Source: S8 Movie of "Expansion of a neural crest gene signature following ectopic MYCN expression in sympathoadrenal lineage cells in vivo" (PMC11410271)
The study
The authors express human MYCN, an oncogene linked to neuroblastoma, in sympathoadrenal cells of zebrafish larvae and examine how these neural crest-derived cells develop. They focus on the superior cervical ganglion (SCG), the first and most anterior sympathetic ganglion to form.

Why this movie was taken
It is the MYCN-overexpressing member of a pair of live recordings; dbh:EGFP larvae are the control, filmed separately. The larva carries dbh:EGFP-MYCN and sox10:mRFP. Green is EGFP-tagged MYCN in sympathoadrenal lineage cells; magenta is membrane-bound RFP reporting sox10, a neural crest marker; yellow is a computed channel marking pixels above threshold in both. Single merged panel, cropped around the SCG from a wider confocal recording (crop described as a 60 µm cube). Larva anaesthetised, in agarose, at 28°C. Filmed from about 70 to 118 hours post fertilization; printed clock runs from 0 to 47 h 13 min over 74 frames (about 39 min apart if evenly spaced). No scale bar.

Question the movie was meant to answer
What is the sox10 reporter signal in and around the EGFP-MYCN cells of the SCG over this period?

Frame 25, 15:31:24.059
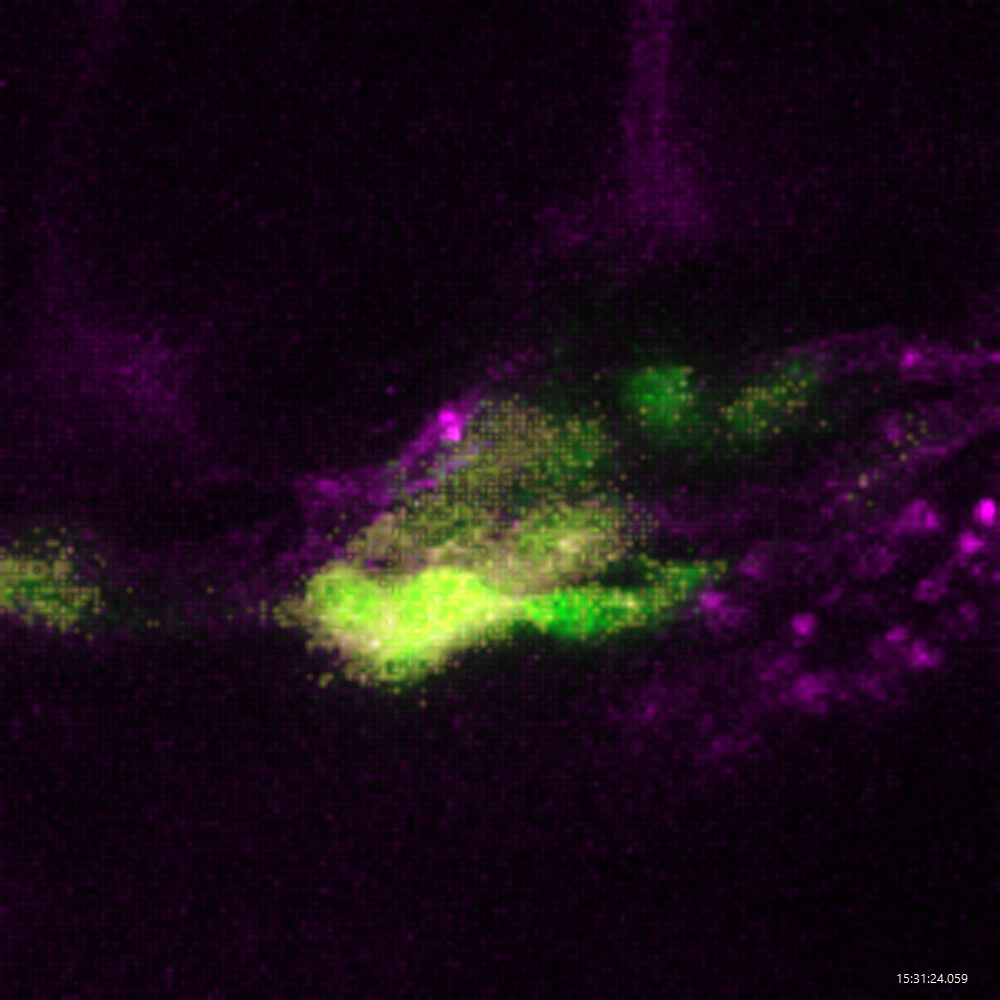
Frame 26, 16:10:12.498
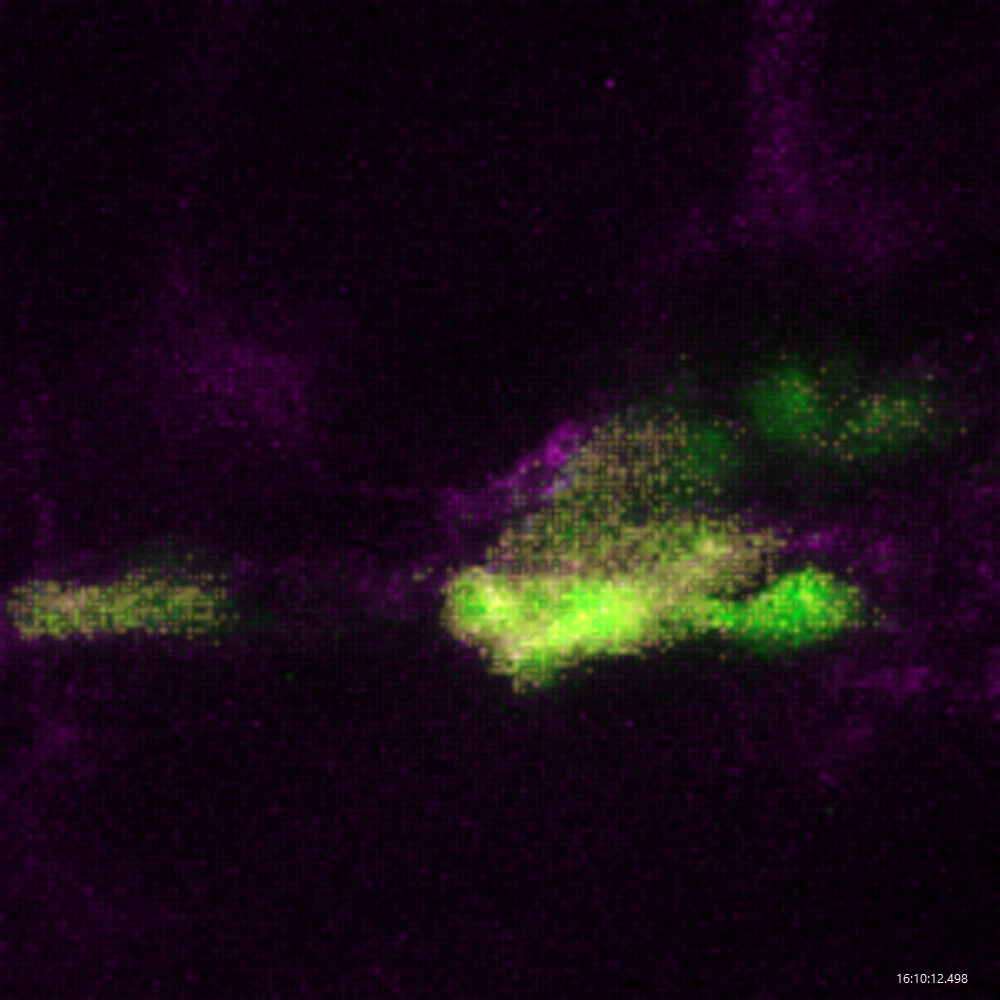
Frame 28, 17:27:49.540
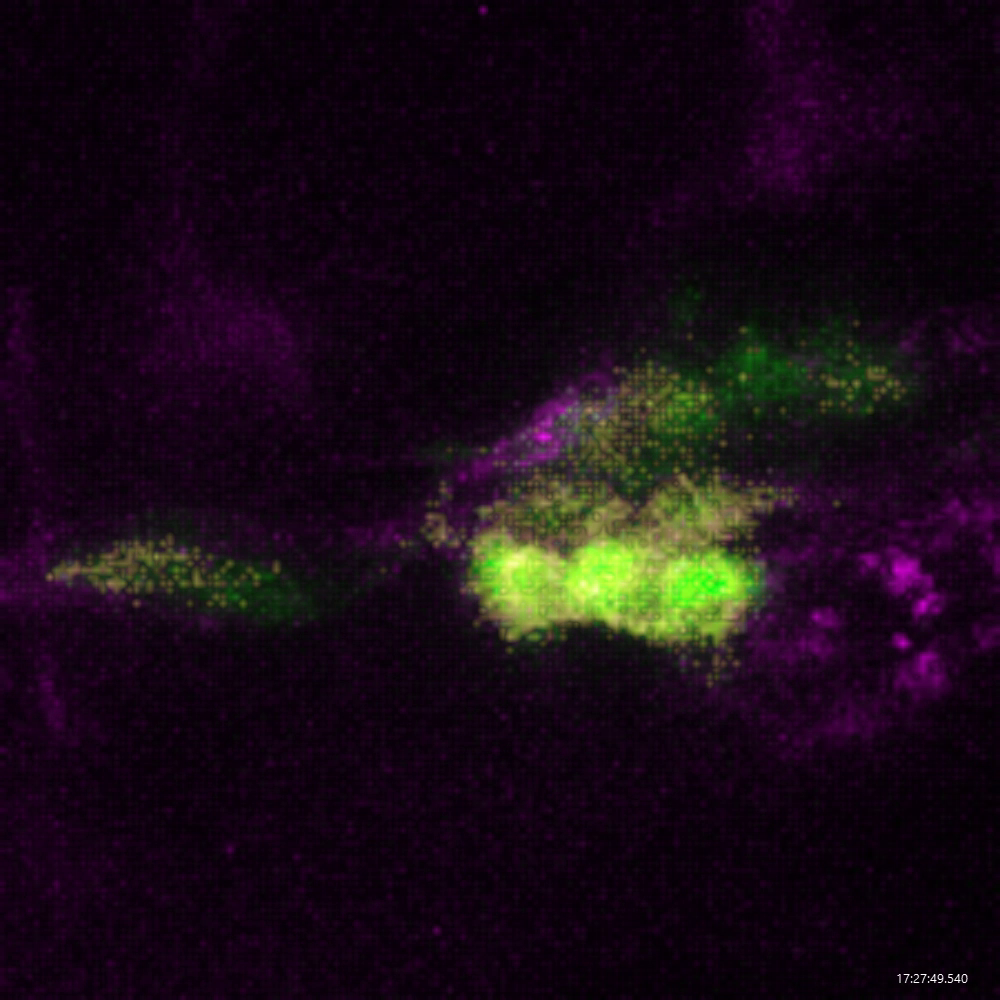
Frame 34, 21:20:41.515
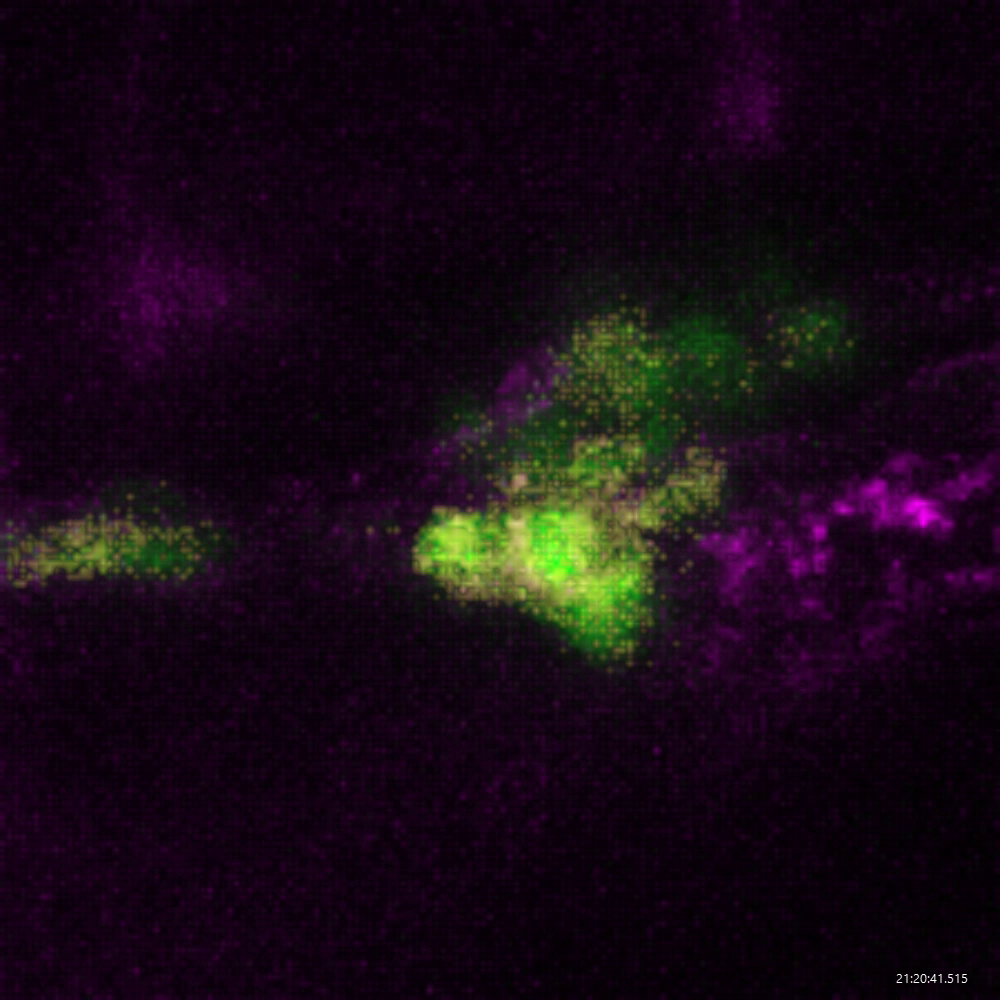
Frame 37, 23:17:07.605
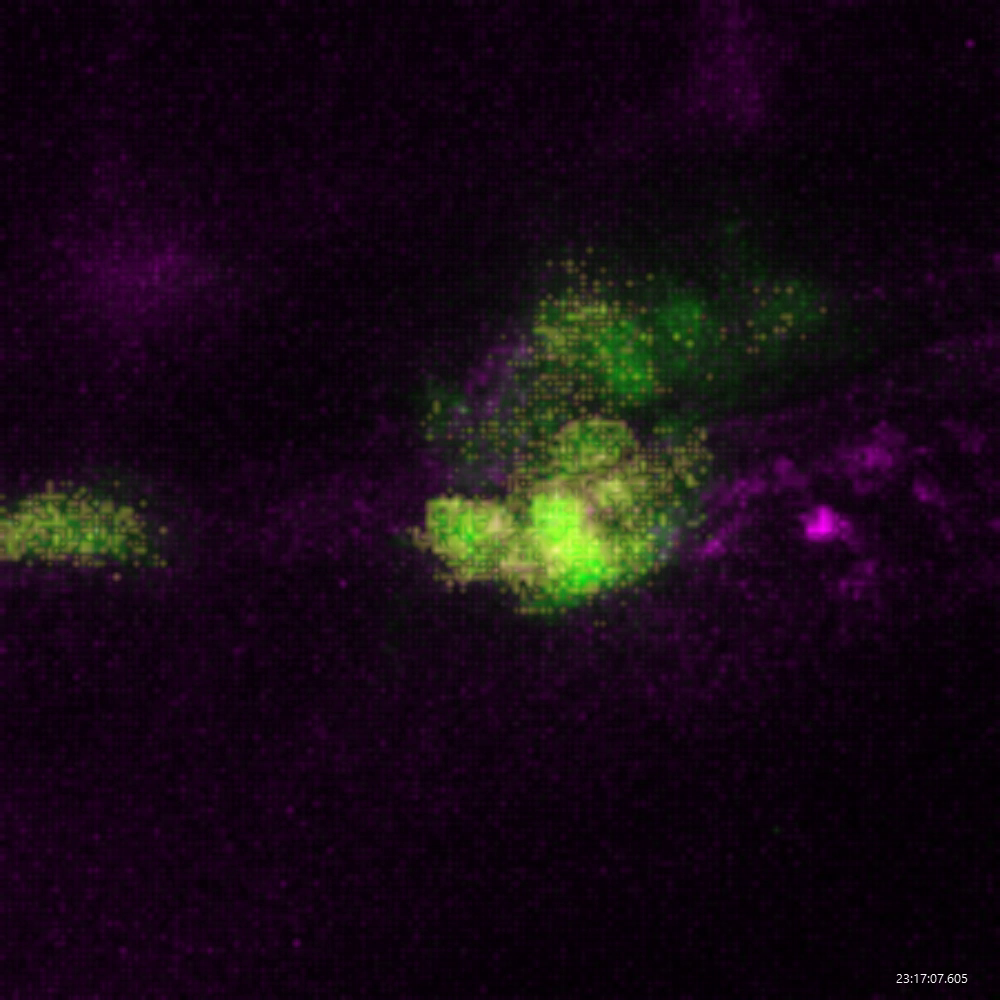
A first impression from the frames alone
EGFP-MYCN-rich cells look poor in sox10 reporter when exposed and regain overlap on contact with the mass. Seen: EGFP-rich cells or domains that stand clear of the ganglion show sparse overlap. The first carries less than half the mRFP of similarly EGFP-rich core parts, and its mRFP about doubles within 39 minutes of its return. A domain exposed at frame 38 and a cell exposed at frames 61-63 also look reporter-poor. Inference: new membrane reporter would need to be made and matured unusually quickly, so overlying or neighbouring membranes, perhaps a glial envelope, probably supply part of the overlap. Much of the apparent double-positive area may therefore not be co-expression within single cells.

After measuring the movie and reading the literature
Some "double-positive" ganglion cells may borrow neighbours' red
In one MYCN-expressing zebrafish larva, two bright green ganglion cells showed little neural-crest red reporter when seen away from the cell mass but were marked double-positive when against it, so part of their overlap may come from neighbouring membranes, which still needs single optical sections to prove.

The paper's live evidence that MYCN keeps a neural-crest programme on is overlap of green EGFP-MYCN with a red sox10 membrane reporter. The first reader noticed green-rich cells that look poor in red when they stand clear of the ganglion. What cannot be tested should come first: no single optical sections are available, and neighbour-supplied overlap was not measured in control larvae. All numbers come from one larva.

The observation holds for 3 of 3 named sites, two cells and one domain. In frames 24-26 a cell extends with core-like EGFP but mRFP of 16-22 against about 50-60 in the core; back against the mass at frame 27 its mean is 37. Its centre changes less, 16.6 to 21-27, and the cell remains a dark hole in red, yet coloc becomes 0.94-1.0. A second bright cell does the reverse: from frame 56 to 59 its red falls from 24.7 to 9.1 and coloc from 0.91 to 0.20 while EGFP stays steady. Its identity inside the mass rests on hand-placed seeds, and it is lost after about frame 64. So emergence with loss was seen once and return with gain once.

The coloc threshold helps explain this: in bright pixels the call flips from rare to nearly universal just above background. I therefore favour little reporter on these two cells and overlap borrowed from adjacent membranes, at about 65%. That is inference. 

Several results pull the other way. Red rose from about 10 to 31 in the empty part of the place where the cell arrived, so a fixed red pattern fails and the cell may carry some red. One reading of the still-extended cell, at frame 25, already equalled the returned value. Detached anterior cells mostly keep red. At frame 61, 4 of the 6 brightest regions are positive and only 1 is clearly poor. Much of the double-positive area may thus be real, and the broader suggestion is not supported. A glial envelope is a guess; no sheath is resolved.

The paper does not describe this behaviour in the passages read. Its counts already show that not every EGFP-MYCN cell is sox10-positive, and Fig 3D, apparently from this window, includes the returned cell in its coloc area. Its fixed transcript data are separate evidence, though the 10 um spot rule could also admit neighbours. Cross-over overlap is a known pitfall, and Sox10-bearing glia wrap sympathetic neurons in mouse. This is a new case of a known kind, limited to two cells. Sections through frames 24-28 and 56-61 of the original stacks would settle it.

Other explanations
A. Real fast gain or loss of reporter in the same cell (about 8%). For: region mean doubles. Against: the late cell falls within about 2 h at constant EGFP, fast for a membrane protein (established knowledge); the centre stays dark after return.
B. Own mRFP present but uneven, on a contact or rear face (about 17%). For: destination patch 10 to 31; rim slightly above centre at frame 27, 39.5 against 35.3. Against: at frame 26 rim 15.6 equals centre 16.6.
C. Focus, depth, channel registration, or mistaken identity of the late cell in frames 56-58 (about 10%). For: view shift at frames 25-26; hand seeds. Against: red bands beside the dark cell stay visible in frames 24-28.
D. EGFP bleed-through creates coloc: disfavoured (EGFP 204, mRFP 5.5).
E. True co-expression in most other cells: not excluded, compatible with the best explanation, and supported by anterior cells, frame 61 counts and transcript data.

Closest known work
Nearest: PMC11410271 (opened, source): same larva and population-level sox10 heterogeneity; what is left as new is only the time course in 2 cells, poor when exposed and coloc-positive when against the mass.
PMC3281864 (opened): false co-localisation from "cross-over" of objects stacked in z; same measurement problem, no live cell leaving a mass.
PMC7299536 (opened): SOX10 absent from neuroblasts and restricted to Schwannian stroma in neuroblastoma; tumours, not zebrafish larvae.
PMC9433091 (opened): mouse satellite glia express Sox10 and envelop sympathetic neurons; makes a glial source plausible, untested here.
Other search results seen as openings only; none described this.

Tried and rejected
Static red background: the return site read about 25-29 at frame 26 against 37 after, but its EGFP-empty part rose from about 10 to 31, so a purely fixed pattern is rejected. "All exposed cells are poor" is rejected by anterior detached cells. "Much of the coloc area is false" is not supported: 4 of 6 bright regions at frame 61 are positive. "Late cell fades and does not rejoin", an earlier reading of mine, is withdrawn: the track is lost after about frame 64. Bleed-through rejected as main source. No resolved membrane ring or glial sheath on these cells. Single sections unavailable; control overlap not measured.

